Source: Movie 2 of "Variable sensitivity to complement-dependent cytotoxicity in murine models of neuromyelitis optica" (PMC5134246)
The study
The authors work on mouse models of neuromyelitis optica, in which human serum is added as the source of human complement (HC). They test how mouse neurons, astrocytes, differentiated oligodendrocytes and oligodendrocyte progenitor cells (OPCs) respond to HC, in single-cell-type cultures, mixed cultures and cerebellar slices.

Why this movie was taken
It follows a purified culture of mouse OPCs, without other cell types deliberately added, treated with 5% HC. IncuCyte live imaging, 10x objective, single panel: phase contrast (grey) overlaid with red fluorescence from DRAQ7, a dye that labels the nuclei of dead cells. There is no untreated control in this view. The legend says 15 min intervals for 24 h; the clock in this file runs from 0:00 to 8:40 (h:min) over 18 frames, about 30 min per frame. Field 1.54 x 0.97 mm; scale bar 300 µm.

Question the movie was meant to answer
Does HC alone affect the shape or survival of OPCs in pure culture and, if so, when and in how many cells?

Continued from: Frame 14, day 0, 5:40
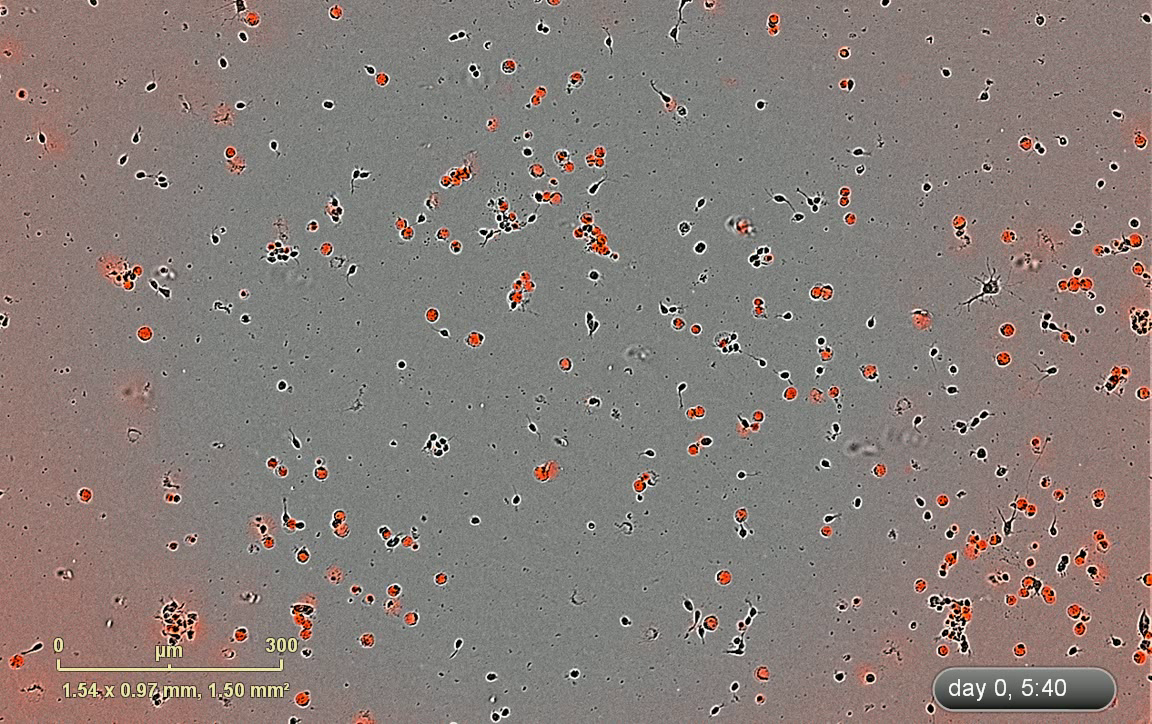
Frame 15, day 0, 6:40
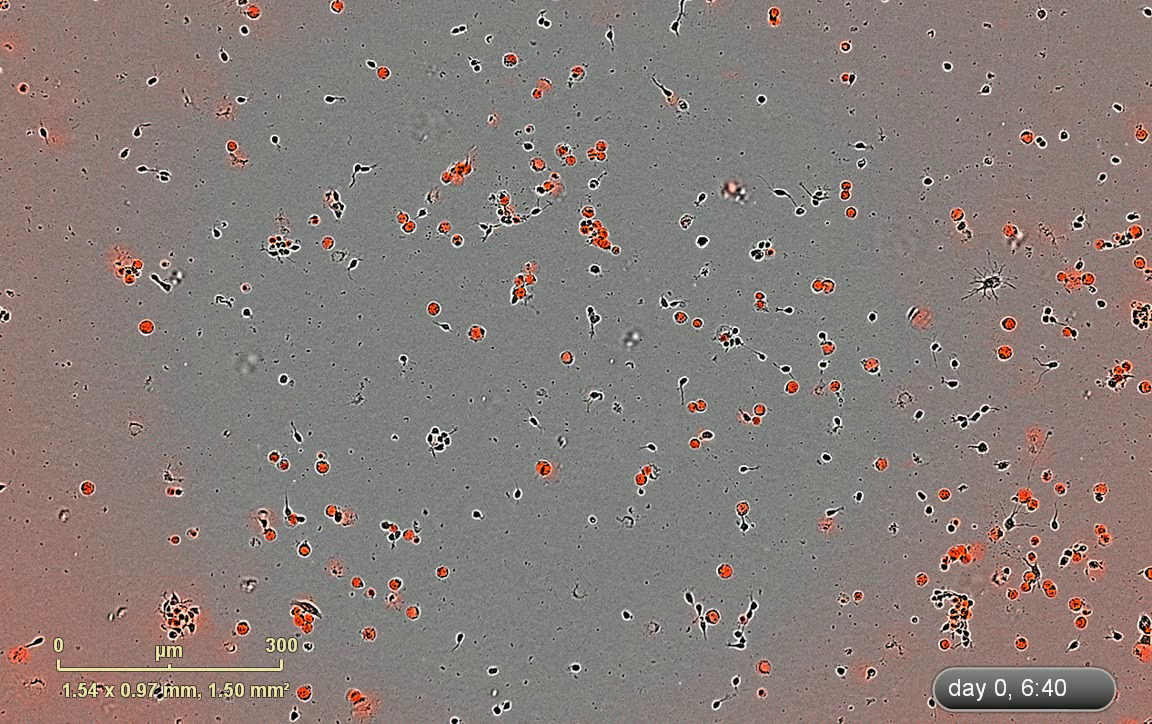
Surviving OPCs are now regrowing processes with little further lysis, so the culture has divided into dead cells and a recovering minority. The stellate cell shortens its dominant arm and puts out fine processes all around its body, which is active remodelling rather than simple persistence. In the lower-right network, the spiky cell adds a sideways arm, and a cell pressed against DRAQ7-positive neighbours extends branched arms. Several dye-free cells elsewhere gain or lengthen tails, and the broad lower-left cell flattens into a longer spindle over its dead neighbours. This outgrowth suggests restored calcium control and cytoskeletal assembly, perhaps after C5b-9 removal and complement exhaustion, although recovery from plating could look the same.

New death is rare: one small round body below the spiky survivor, nearly dye-free at 5:40, becomes clearly DRAQ7-positive. Meanwhile older dead nuclei keep dispersing, including the ragged, long-positive one beside the spiky survivor, the middle of a positive trio at the right and one beneath a tailed cell. That tailed cell still excludes dye, so release of a neighbour's contents is not immediately lethal.

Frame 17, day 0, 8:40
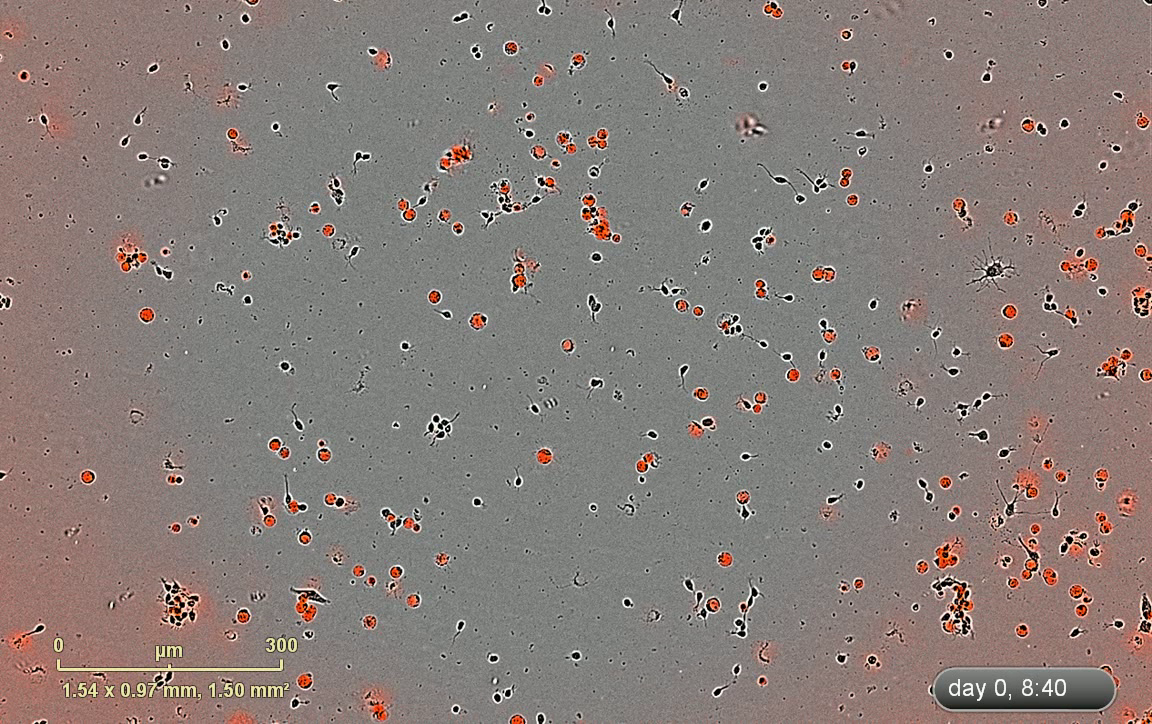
The surviving OPCs keep extending processes and begin to reconnect, while clear new lysis stays rare. The spiky survivor in the lower-right network lengthens its upward arms, and its sideways arm now reaches the tailed cell beside it. A Y-shaped cell below the stellate cell lengthens its trailing process, and members of a largely dye-free cluster left of centre put out fine arms, although an earlier DRAQ7-positive member has faded to a ghost among them. The broad lower-left cell stays stretched across its dead neighbours. This slow outgrowth, unlike the retraction within minutes at the start, probably reflects restored calcium control, renewed adhesion and cytoskeletal assembly.

Several nuclei that were sharp at 6:40 are now ragged or diffuse, so the DRAQ7 count increasingly understates cumulative death.

Over this record, OPCs exposed to HC collapse early, many lyse over the next few hours, and a sizeable minority survives, some regaining processes. This fits a self-limiting complement attack, but without an untreated or heat-inactivated-serum control, HC cannot be separated from preparation stress.

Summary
OPCs rely on an intact membrane and a contractile, adhesive cytoskeleton to hold their processes. At 0:00 many are bipolar or branched, with about two dozen DRAQ7-positive cells or fragments. Within 15 min many retract, and by 0:45 rounding is widespread while most still exclude DRAQ7. Membrane failure follows: remaining processes bead around 1:15, and compact positive bodies roughly double between 1:15 and 2:00, several having swollen and paled. This sequence fits sublytic calcium entry and contraction, then C5b-9 lysis, although the movie measures neither calcium nor C5b-9 and other necrosis could look similar. Lysis slows from about 2:30, and clear new positives are rare by 5:40. Many small cells, and a few branched ones, remain dye-free. From 4:40 to 8:40 some survivors regrow processes, probably after restoring calcium control. Dead nuclei meanwhile fade, disperse or drift away. Complement consumption, or a better-protected remainder, could explain the slowdown; so could fading preparation stress.

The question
The movie answers this partly. OPC shape changes in most spread cells by 0:15–0:45, and survival falls fastest between 1:15 and 2:00, then more slowly to about 4:40. Compare 0:00, 1:15 and 2:30 for the collapse and death, then 5:40 and 8:40 for the plateau and regrowth. About 120 compact and 30 diffuse DRAQ7-positive bodies remain at 8:40, against some 370 cell bodies that can be separated at the start. Dye-free bodies fall from about 350 to 150, a larger loss than the positive count shows, because corpses fade and detach and some cells overlap in clusters. The companion film of differentiated oligodendrocytes in HC collapses and takes up DRAQ7 over a similar few hours, but also lacks an untreated control. The timing suits direct complement injury without other cell types. Natural anti-Gal antibodies in human serum can activate complement (PMC9569695) and might be a trigger on mouse cells, but no untreated or heat-inactivated-serum control separates HC from other serum factors or handling. Purity is not shown, and the file ends at 8:40, not 24 h.

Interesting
First, some cells rebuild processes after collapse. The stellate cell near the right retracts partly, then bears radial processes by 8:40. A broad lower-left cell elongates, apparently rounds or moves, then lies as a spindle across corpses. The regrowth is clear; recovery from C5b-9 is a guess, and either cell could be a contaminating microglial cell or astrocyte. Calcium imaging with C5b-9 staining, then NG2/PDGFRα, Iba1 and GFAP labelling, would test both.

Second, clusters differ in fate. One left of centre loses a single member to DRAQ7, which then fades, while the others stay dye-free and put out arms by 8:40; several upper-centre clusters become largely positive. The contrast is clear, its cause uncertain: shared lineage, maturation state or regulator levels could contribute. Staining for Crry, CD55, CD59 and deposited C3 after live tracking would help.

Third, corpses diverge: some nuclei stay sharp for hours while others become diffuse. I am fairly confident of the divergence, less so that nucleases cause it. Nuclease inhibition or DNase-depleted serum, with z-stacks to exclude lift-off, could decide.

